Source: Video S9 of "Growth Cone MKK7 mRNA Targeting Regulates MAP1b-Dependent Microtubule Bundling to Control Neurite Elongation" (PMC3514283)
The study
The authors use N1E-115 mouse neuroblastoma cells, which put out neurites when differentiated by serum starvation, to study messenger RNAs found in neurites and the role of JNK signalling in neurite outgrowth.

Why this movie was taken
It belongs to an siRNA test of proteins in a JNK signalling network found in neurites. Four panels side by side, separated by red lines and labelled, from left to right: Control (control siRNA), DLK (a kinase far upstream of JNK), JNK1, and MAP1b (a microtubule-associated protein). Each name is the gene knocked down. Cells were transfected with siRNA, starved of serum, replated on laminin and filmed live, by the general methods from about 3-4 h after plating. Phase contrast only; no fluorescent marker. The clock at top right is in hours:minutes and runs from 00:00 to 24:00; 145 frames, so about 10 min per frame if evenly spaced. Scale bar (lower right) 50 µm.

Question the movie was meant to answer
How do the cells and their neurites behave over a day in each knockdown, compared with control?

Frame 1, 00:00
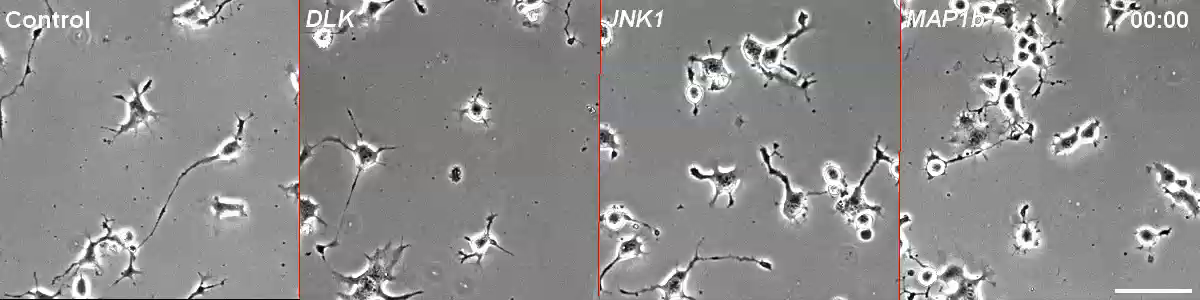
These are N1E-115 neuroblastoma cells, which on serum withdrawal turn from dividing, rounded cells into neuron-like ones. Laminin engages their integrins, actin-driven growth cones pull and explore at the tips, and microtubules pushing in behind consolidate each protrusion into a neurite. JNK signalling is known from other neurons to tune this microtubule support: DLK acts through MKK4 or MKK7, depending on the cell type (PMC4980599), to activate JNKs, and JNK1 phosphorylates microtubule-associated proteins, MAP2 among them (PMC4162472). MAP1b is a likely further target; its phosphorylated form favours dynamic microtubules (PMC10987652). The experiment removes one component per panel, so a day of filming can show whether extension, retraction, branching or cell movement depends on it.

Outgrowth is already under way in all four populations, as expected if filming began hours after plating, so none of the knockdowns blocks initiation outright. A control cell carries a neurite of roughly 80 µm, while its neighbours bear short, spiky processes. One DLK-knockdown cell has long, thin neurites. Two JNK1-knockdown cells in the close-up have thick, blunt-ended processes, one bent and forked near its tip. MAP1b-knockdown cells lie mostly in tight clusters, yet many already bear spikes or branched processes, and a round one sends a process of about 60 µm to its neighbours. With so few cells, uneven density and unknown knockdown efficiency, these differences are only starting points; the dynamics will be more telling.

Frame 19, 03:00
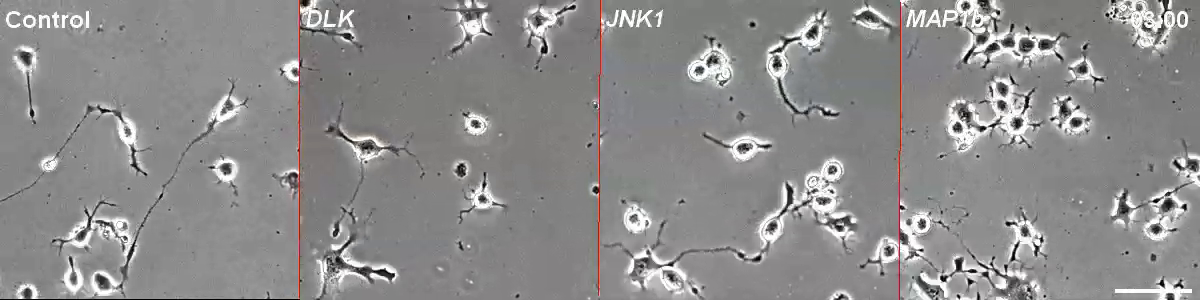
Outgrowth in these cells is a contest between extension and collapse, with only some processes being consolidated. The long control neurite grows from roughly 85 to 120 µm within the first hour, then holds its length, consistent with microtubule support or an anchored tip. A nearby star-shaped control cell loses most of its spikes and becomes bipolar, so it is polarising.

JNK1-knockdown cells do this too: one star-shaped cell rounds up and becomes bipolar, and another extends a long, curved process. In the close-up, a thin bridge to neighbours is lost while the thick process persists and swings toward them, so loss is selective. The DLK-knockdown cell keeps its long thin neurite, while a smaller neighbour loses its short processes.

The round MAP1b-knockdown cell loses its long process abruptly: about 60 µm at first, it is gone between 01:00 and 01:10, and the phase-bright cell body then moves into the cluster it had touched, as expected of recoil. Other cells there keep making short spikes. One moves away trailing a long process, gone by 02:00, probably detached or retracted. No knockdown yet differs convincingly from control.

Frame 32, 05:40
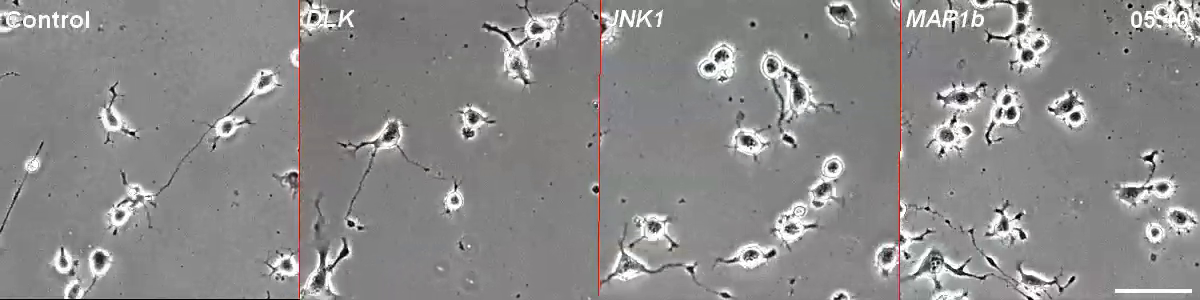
Polarity is proving reversible: cells withdraw whole processes and build new ones within an hour, probably as actomyosin contraction overtakes poorly anchored or weakly microtubule-supported arms. The bipolar JNK1-knockdown cell shortens its arms by 03:40, becomes bipolar along a nearly perpendicular axis by 04:30, then loses that and ends with short spikes. Its neighbour's thick process shortens to a stub, so the earlier impression that it was a stable survivor was premature.

Control cells do the same: one bipolar cell becomes a short, several-pronged cell, and a thin neurite retracts between 03:40 and 04:30. Even the long control neurite is trimmed: about 130 µm long at 04:00, it loses its distal third by 04:10 and ends on a cell group, which probably serves as its new anchor. The remaining shaft persists and lengthens again as its soma shifts outward and another cell migrates onto it; its straightness suggests tension. The DLK-knockdown cell likewise keeps its long neurite, while a smaller neighbour rounds up and re-sprouts.

Most MAP1b-knockdown cells still carry short spikes, though some long, thin processes are present, so long-process formation is not abolished. Turnover alone does not separate knockdowns from control.

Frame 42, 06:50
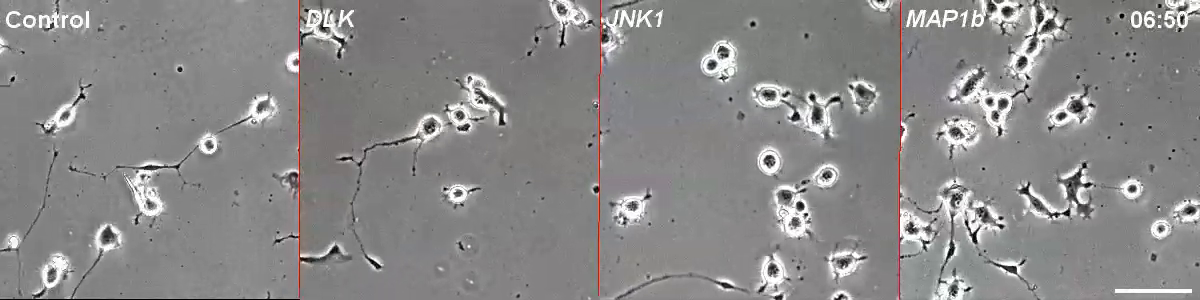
Neurites are now lengthening partly by towing. In the DLK-knockdown cell, the soma gradually moves toward its neighbours while the branched arms stay behind on a new common stem, and the longest arm's tip also advances. The path from soma to tip grows from about 60 to roughly 120 µm, even as the thin link to another cell is lost after 06:00. Anchored growth cones resisting soma traction would explain this, with microtubules probably filling the stretched shaft; this cell evidently does not need full DLK levels.

The long control neurite is remodelled into a forked end while its passenger cell migrates along it, and another control neurite extends about 60 µm. A JNK1-knockdown process of roughly 100 µm persists as its apparent soma leaves view, yet a nearby cell switches between bipolar, star-shaped and compact forms within tens of minutes. Two MAP1b-knockdown cells flatten into broad, forked shapes, so spreading is possible at this knockdown level.

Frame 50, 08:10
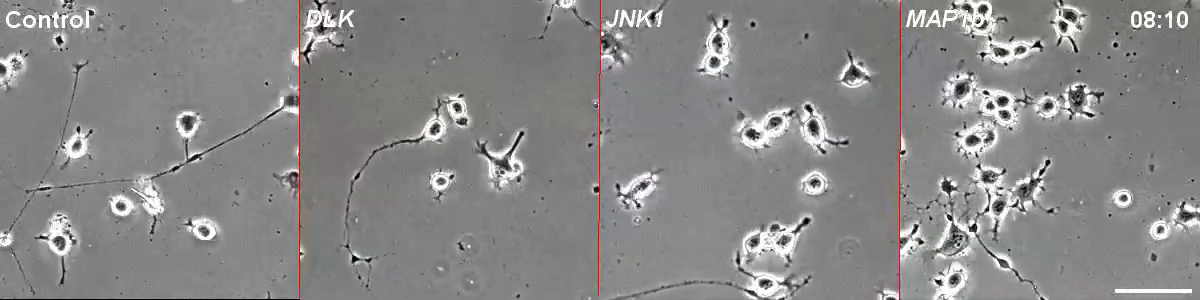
Control neurites are now extending persistently, with growth concentrated in leading tips while side branches are withdrawn. The forked control neurite loses its side arm as its main tip advances about 30 µm; with its soma also moving outward, the path straightens and lengthens from roughly 140 to 185 µm. A second, thin control neurite grows about 50 µm in 80 min and crosses the first one's path. This steadiness suggests adhesive growth cones with microtubules following, and the straightening suggests tension. The passenger cell's soma moves off its track, keeping a short tether. Growth is not universal: another control cell loses its neurite and rounds up between 07:40 and 08:00.

The DLK-knockdown neurite also absorbs its side branches into one smooth shaft, but stays near 120 µm with an almost stationary tip, so this neurite is maintained without net extension. Most visible JNK1- and MAP1b-knockdown cells still only reshuffle short processes, although a long process persists in each. The broad MAP1b-knockdown cells contract again, so that spreading was transient.

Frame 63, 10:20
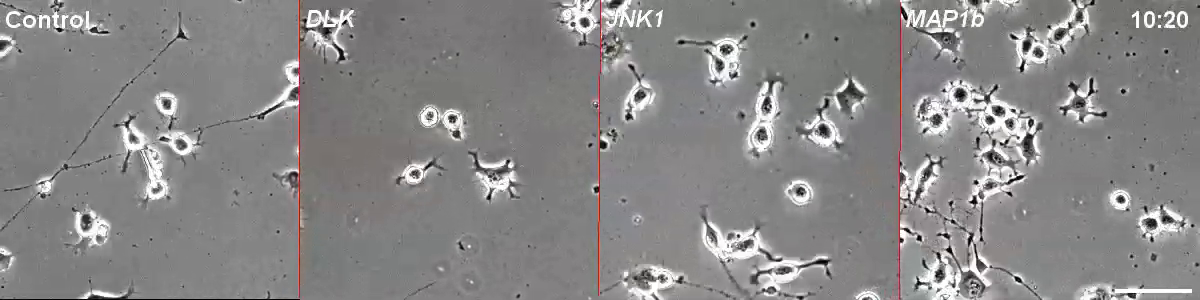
Long neurites now diverge in fate, with fast collapse in one DLK-knockdown cell and further growth under tension in a control. The DLK-knockdown neurite keeps its length of over 100 µm, its tip still probing, until 09:50; by 10:00 only a stump of about 25 µm remains, ending in a blebbing bulb. The soma itself then blebs and is round and phase-bright by 10:20. Losing most of that length within ten minutes suggests adhesion failure and contractile recoil, though severing, or a failing cell, would look similar. Its earlier maintenance was therefore not permanent, but one event cannot tie the loss to DLK.

The thin control neurite turns, advances its tip and pulls straight by 09:20, gaining roughly 50 µm of visible length by 10:20. It and the older neurite are kinked where they meet, so they probably adhere and pull on each other. A round control cell flattens within 20 minutes and crawls away.

The JNK1-knockdown long process persists near the lower edge, thin and beaded and about 85 µm in view, as its probable soma re-enters by 10:20; neighbours extend thicker arms. MAP1b-knockdown cells build a denser web of thin branches, and a beaded neurite of roughly 110 µm now runs past them.

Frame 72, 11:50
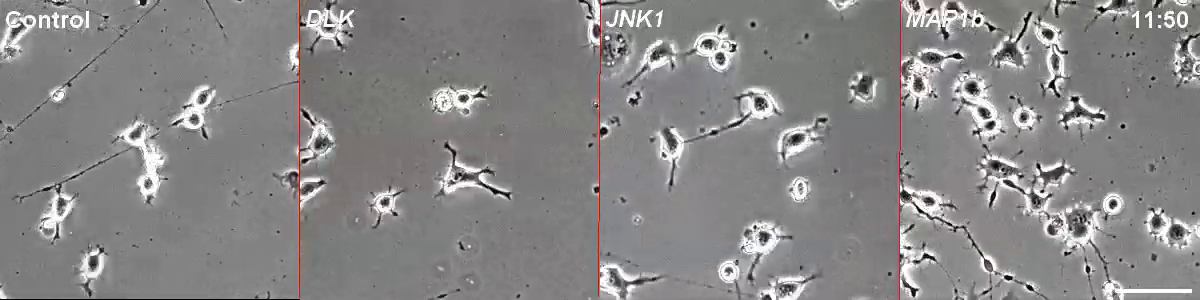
Tension stored in the control neurites is now being released, which supports my guess that the two long processes adhered and pulled on each other. They separate between 10:40 and 10:50, and the thinner neurite springs straight and shifts sideways, carrying a small round cell that sits on it. The older neurite survives: its soma leaves view while its tip is drawn back into view, leaving a straight shaft of at least 185 µm. Soma traction probably outpulls the growth cone here, so this is towing rather than tip growth.

Nearby DLK-knockdown cells make only short processes; one goes from star-shaped to bearing three thick arms, so sprouting persists. The cell that lost its neurite stays round and turns granular, but a thin neurite with a swollen tip enters from a DLK-knockdown cell below the field.

Two JNK1-knockdown cells that were in contact move apart after 11:00, and one draws out a process of about 40 µm toward the other, probably from a retained contact. A round one pinches into two lobes by 10:40 and is a single oval again by 11:40, an aborted division or a dying cell.

The MAP1b-knockdown web thins out, but the beaded neurite of roughly 110 µm persists, so long neurites can be maintained at this knockdown level.

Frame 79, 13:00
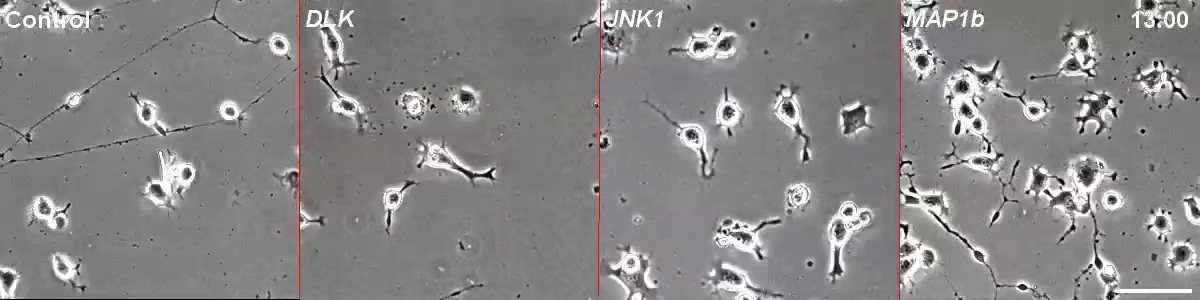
Control neurites now behave as movable, adhesive cables that other cells pull on. The thinner neurite shifts sideways with the small round cell it carries and shows a Y-shaped junction, with one branch leading to a round cell. The older neurite's distal end swings roughly 25 µm toward it and reaches the edge of view, so its tip is not fixed. Of two paired control cells, one crawls across this older shaft between 12:20 and 12:40; the other ends on it, where the shaft bends. A third cell reorients and plants a thick process on it by 12:40. Adhesion plus contractile pulling probably explains the bend.

In the JNK1 knockdown, the link between two cells is lost between 12:00 and 12:10, and one of them regrows a thin process within the hour; the long beaded neurite near the lower edge fades away by about 12:40.

DLK-knockdown cells polarise into bipolar or one-armed forms, but the round, granular cell that lost the long neurite is ringed by dark fragments from 12:20, so it is probably dying. That neurite's collapse may therefore have been an early sign of cell death rather than a specific failure of maintenance. The MAP1b-knockdown beaded neurite persists, strengthening the case that its maintenance tolerates this knockdown.

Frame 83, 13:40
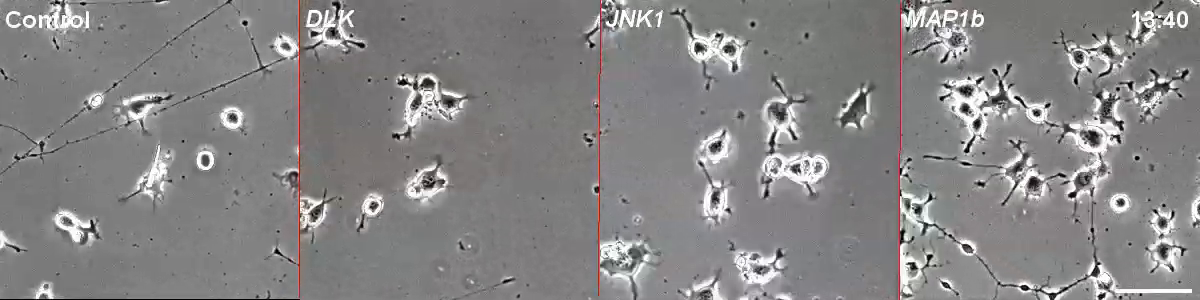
Contact and traction now rearrange cells as well as neurites. In the JNK1 knockdown, a cell with rounded companions withdraws one thick process by 13:10, puts out a forked one by 13:20 and reaches a granular round cell. That cell had been nearly still, but shifts about 20 µm with the group by 13:40, as expected if adhesion makes it passive cargo. Nearby, a hooked process is lost by 13:30, so motility and rapid turnover both persist.

The long control neurites regain contact near one branch point, and a branch now bridges them farther along. The shaft moves clear of the cell that ended on it, while another control cell rounds up, then re-spreads along it.

DLK-knockdown cells gather around the fragmenting cell, which they overrun by 13:30–13:40 while its debris still lies around them, supporting its death; a forked neighbour retracts.

In the MAP1b knockdown, a second thin process straightens toward the beaded neurite's junction, probably under tension, while another process lengthens to roughly 60 µm, partly as its soma moves away.

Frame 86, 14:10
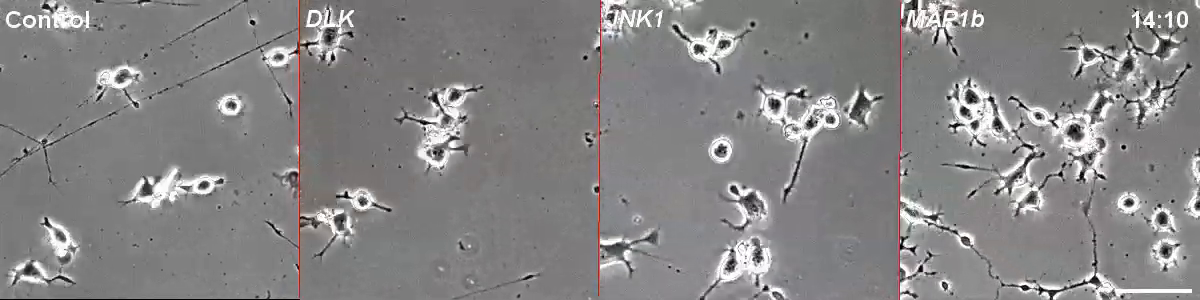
Towing also works at this level of JNK1 knockdown, carrying other cells along. The JNK1-knockdown cell with rounded companions travels about 30 µm to the star-shaped cell above it while its process's tip stays almost still, so the process lengthens from roughly 15 to 45 µm, fastest after 14:00. Its fork narrows to a tapered end as the shaft straightens, as expected if a firmly held tip resists soma traction and microtubules fill the stretched shaft. The granular cell rides along nearly as far, supporting passive transport. Nearby, one JNK1-knockdown cell withdraws all its processes and is round by 14:10, while its former partner moves away.

DLK-knockdown cells make equally short-lived arms: a link between two is lost by 14:00 as one joins the cluster, where an approximately 35 µm process is lost within ten minutes.

A round control cell becomes bipolar and meets its neighbour, beneath still intact long neurites. In the MAP1b knockdown, the 60 µm process shortens abruptly, but the beaded neurite persists.

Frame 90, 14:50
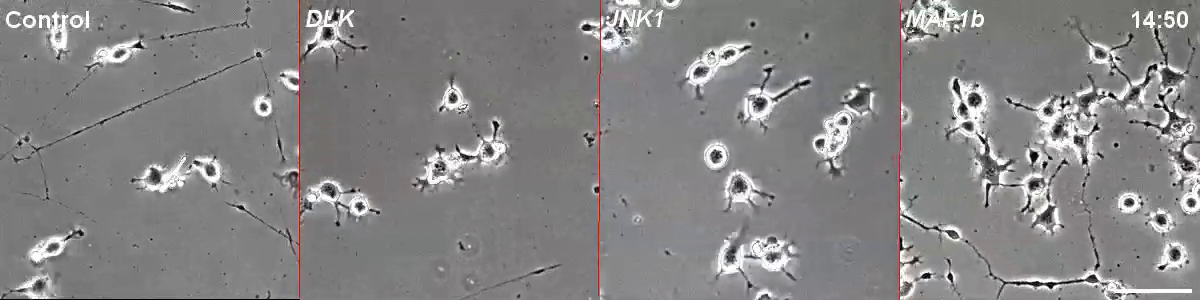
Towing only lengthens a process while its tip holds, and in the JNK1 knockdown that anchorage has now failed. The towed process loses about half its length by 14:20, leaving a swollen tip like a retraction bulb, and is a stub by 14:30. The firm grip I inferred was therefore brief. Its group separates from the star-shaped cell by 14:40.

A round JNK1-knockdown cell flattens, sprouts several processes by 14:30 and is round again by 14:50; its arm and a neighbour's nearly meet before both withdraw. A round control cell completes the same cycle equally fast, so this probably reflects shared contractile turnover rather than JNK1 loss.

Both long control neurites now end within view. One stays straight but stops where another cell's process crosses it, possibly held there after its distal part detached. DLK-knockdown cells partly disperse from their cluster, while the neurite entering from below keeps advancing and now shows about 70 µm of straight shaft, so sustained extension is possible at this knockdown level. In the MAP1b knockdown, the thin process joining the beaded neurite becomes wavy by 14:40, as if released from tension, yet both persist.

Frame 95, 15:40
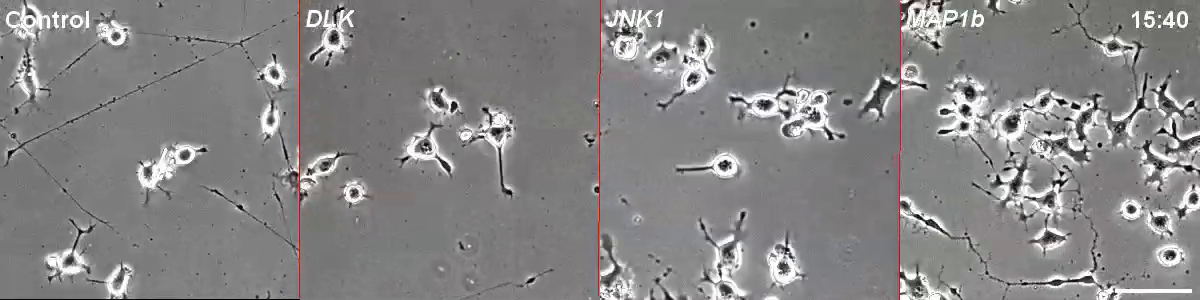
Single cells can polarise, lengthen a process and lose polarity within an hour in more than one knockdown. A round JNK1-knockdown cell sprouts one arm by 15:10, becomes bipolar by 15:30, then loses one arm within ten minutes while the other remains at about 25 µm. Selective contraction or weaker adhesion on one side probably decides which survives. A neighbour crawls about 40 µm, trailing a process, and the group that separated earlier rejoins the star-shaped cell by 15:40.

A DLK-knockdown cell rebuilds a process of roughly 35-40 µm with a swollen tip. Its tip advances at first, then holds as the soma draws back, so growth and towing both contribute; regrowth is possible at this knockdown level.

The two long control neurites converge by 15:30, and a shaft again continues out of view beyond the junction, so their visible ends were not permanent. A branch near the opposite end straightens to about 80 µm.

MAP1b-knockdown cells flatten into broad, forked shapes, while the wavy and beaded neurites persist.

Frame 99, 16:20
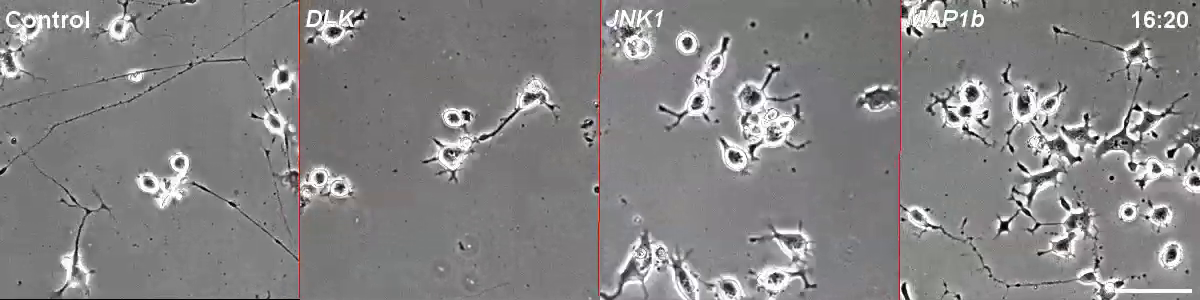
Control, DLK-knockdown and MAP1b-knockdown cells now lengthen processes by walking away from a held end, so this towing tolerates both knockdowns. The DLK-knockdown cell drops its downward process between 15:50 and 16:00, but its newer arm stays attached beside a neighbour. The soma then crawls about 30 µm away, leaving a straight shaft of roughly 40 µm, so the contact probably serves as an anchor. In the same ten minutes the long DLK-knockdown neurite entering from below vanishes, leaving only a faint trace after more than five hours of growth. An upper MAP1b-knockdown cell shifts off while its tip holds, straightening its process to about 50 µm.

A control cell's forked process meets the loose end of a long neurite's branch by about 16:00, then stretches to roughly 40 µm as its soma moves away. Above it, another neurite comes free of a cell and springs straight, again implying stored tension.

The lone JNK1-knockdown cell loses its 25 µm arm by 15:50, so that arm was no lasting survivor. It becomes bipolar on a new axis, loses one end by 16:10 and meets the clustered group, which has moved about 30 µm toward it.

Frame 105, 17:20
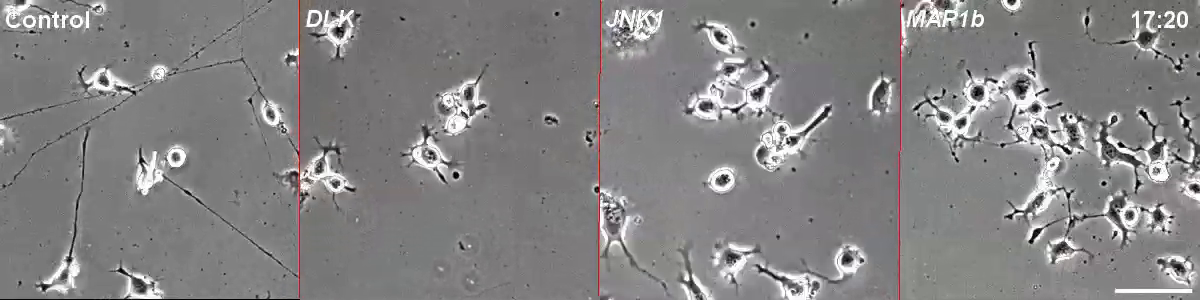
Long processes again end in opposite ways, and the MAP1b-knockdown beaded neurite finally fails. After more than six hours, it shortens from 16:40 and is gone by about 17:00, as a granular cell appears partway along its former path, then reaches the other end, probably the end cell pulled inward by recoil. Its persistence was therefore long but not permanent; one loss cannot be tied to MAP1b.

A control cell resolves its forked process into one straight shaft, lengthening from roughly 40 to 80 µm while its soma barely moves. The branch it had touched lets go by 16:30 and shortens back toward its parent neurite with a swollen tip by 16:40, so it was not incorporated; the new length is mostly tip growth from one arm of the fork, while the other arm is withdrawn.

The DLK-knockdown towing reverses: the soma returns toward its neighbours and the 40 µm shaft disappears. A thin process of similar length appears by 16:50 and is lost by 17:20.

The JNK1-knockdown group pulls away, straightening a thick process to about 30 µm. A smooth, low-contrast bulge grows on a companion, possibly a bleb from a dying cell.

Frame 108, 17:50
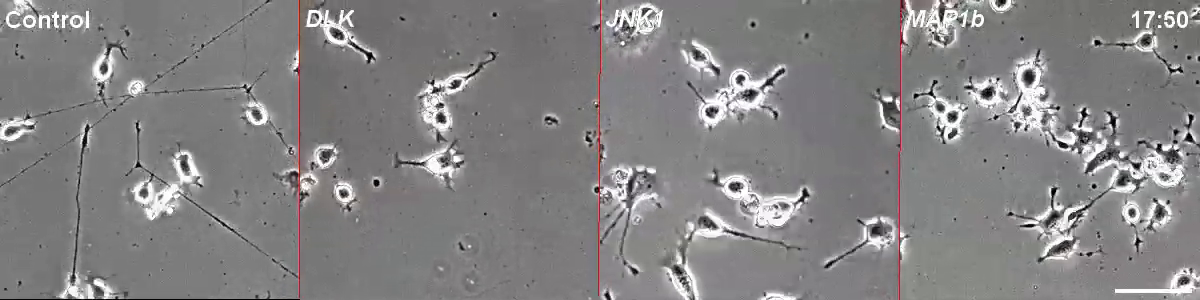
Tip growth and soma movement now combine to build a neurite quickly in the JNK1 knockdown. A star-shaped cell resolves its short spikes into one arm of about 15 µm by 17:30. The tip then advances steadily by roughly 12 µm per frame, and after 17:40 the soma also crawls away, leaving a tapered process of about 55 µm. Actin-driven growth cone advance, with microtubules filling the shaft, is the likely mechanism, so outgrowth is still possible at this knockdown level. A neighbour's bent process snaps straight as its tip shifts inward, suggesting lost grip under tension. The clustered group drops its thick process by 17:30 as the lone round cell spreads and joins it.

Several DLK-knockdown cells polarise into arms of about 20–30 µm, while two others round up.

The diagonal control neurite's branch advances about 15 µm past the cells beneath it, supporting tip growth, and the 80 µm shaft holds. MAP1b-knockdown cells mostly reshuffle branches, though a thin link persists.

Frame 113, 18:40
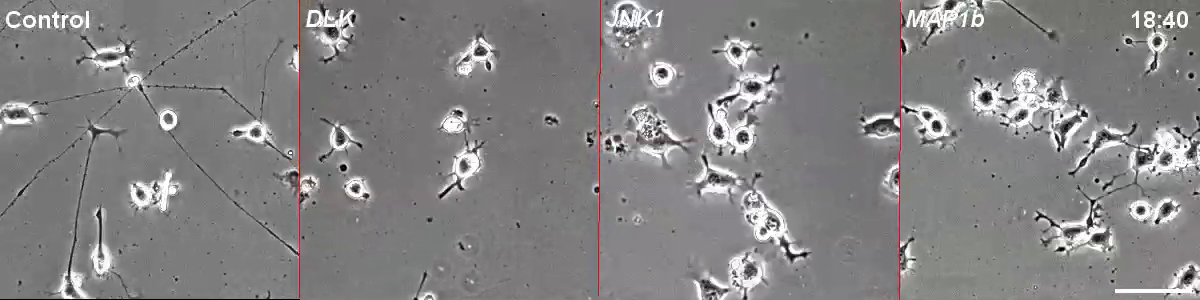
Control neurites are being stabilised by contact, while the knockdown cells in view mostly lose their longer processes. The diagonal control neurite's branch reaches the junction beneath the small round cell, and by 18:30–18:40 the bent route has become one straight line, so it probably adhered and came under tension; a cell beside it rounds up. The 80 µm shaft draws back slightly at 18:10, then its tip re-advances and fans into a broad growth cone, suggesting renewed actin-driven spreading on microtubules that never collapsed. Below, another control cell raises a process of about 25–30 µm.

The JNK1-knockdown process of about 55 µm swings downward but survives until 18:20, is lost within ten minutes, and its soma then flattens into a spiky form, so building it was easier than keeping it. Neighbours converge into a chain.

DLK-knockdown arms of 20–30 µm also come and go within tens of minutes. A MAP1b-knockdown process lengthens to roughly 40–45 µm by 18:20, then collapses by 18:30, while another enters from above. Controls have shown equally fast collapses, so this contrast remains suggestive.

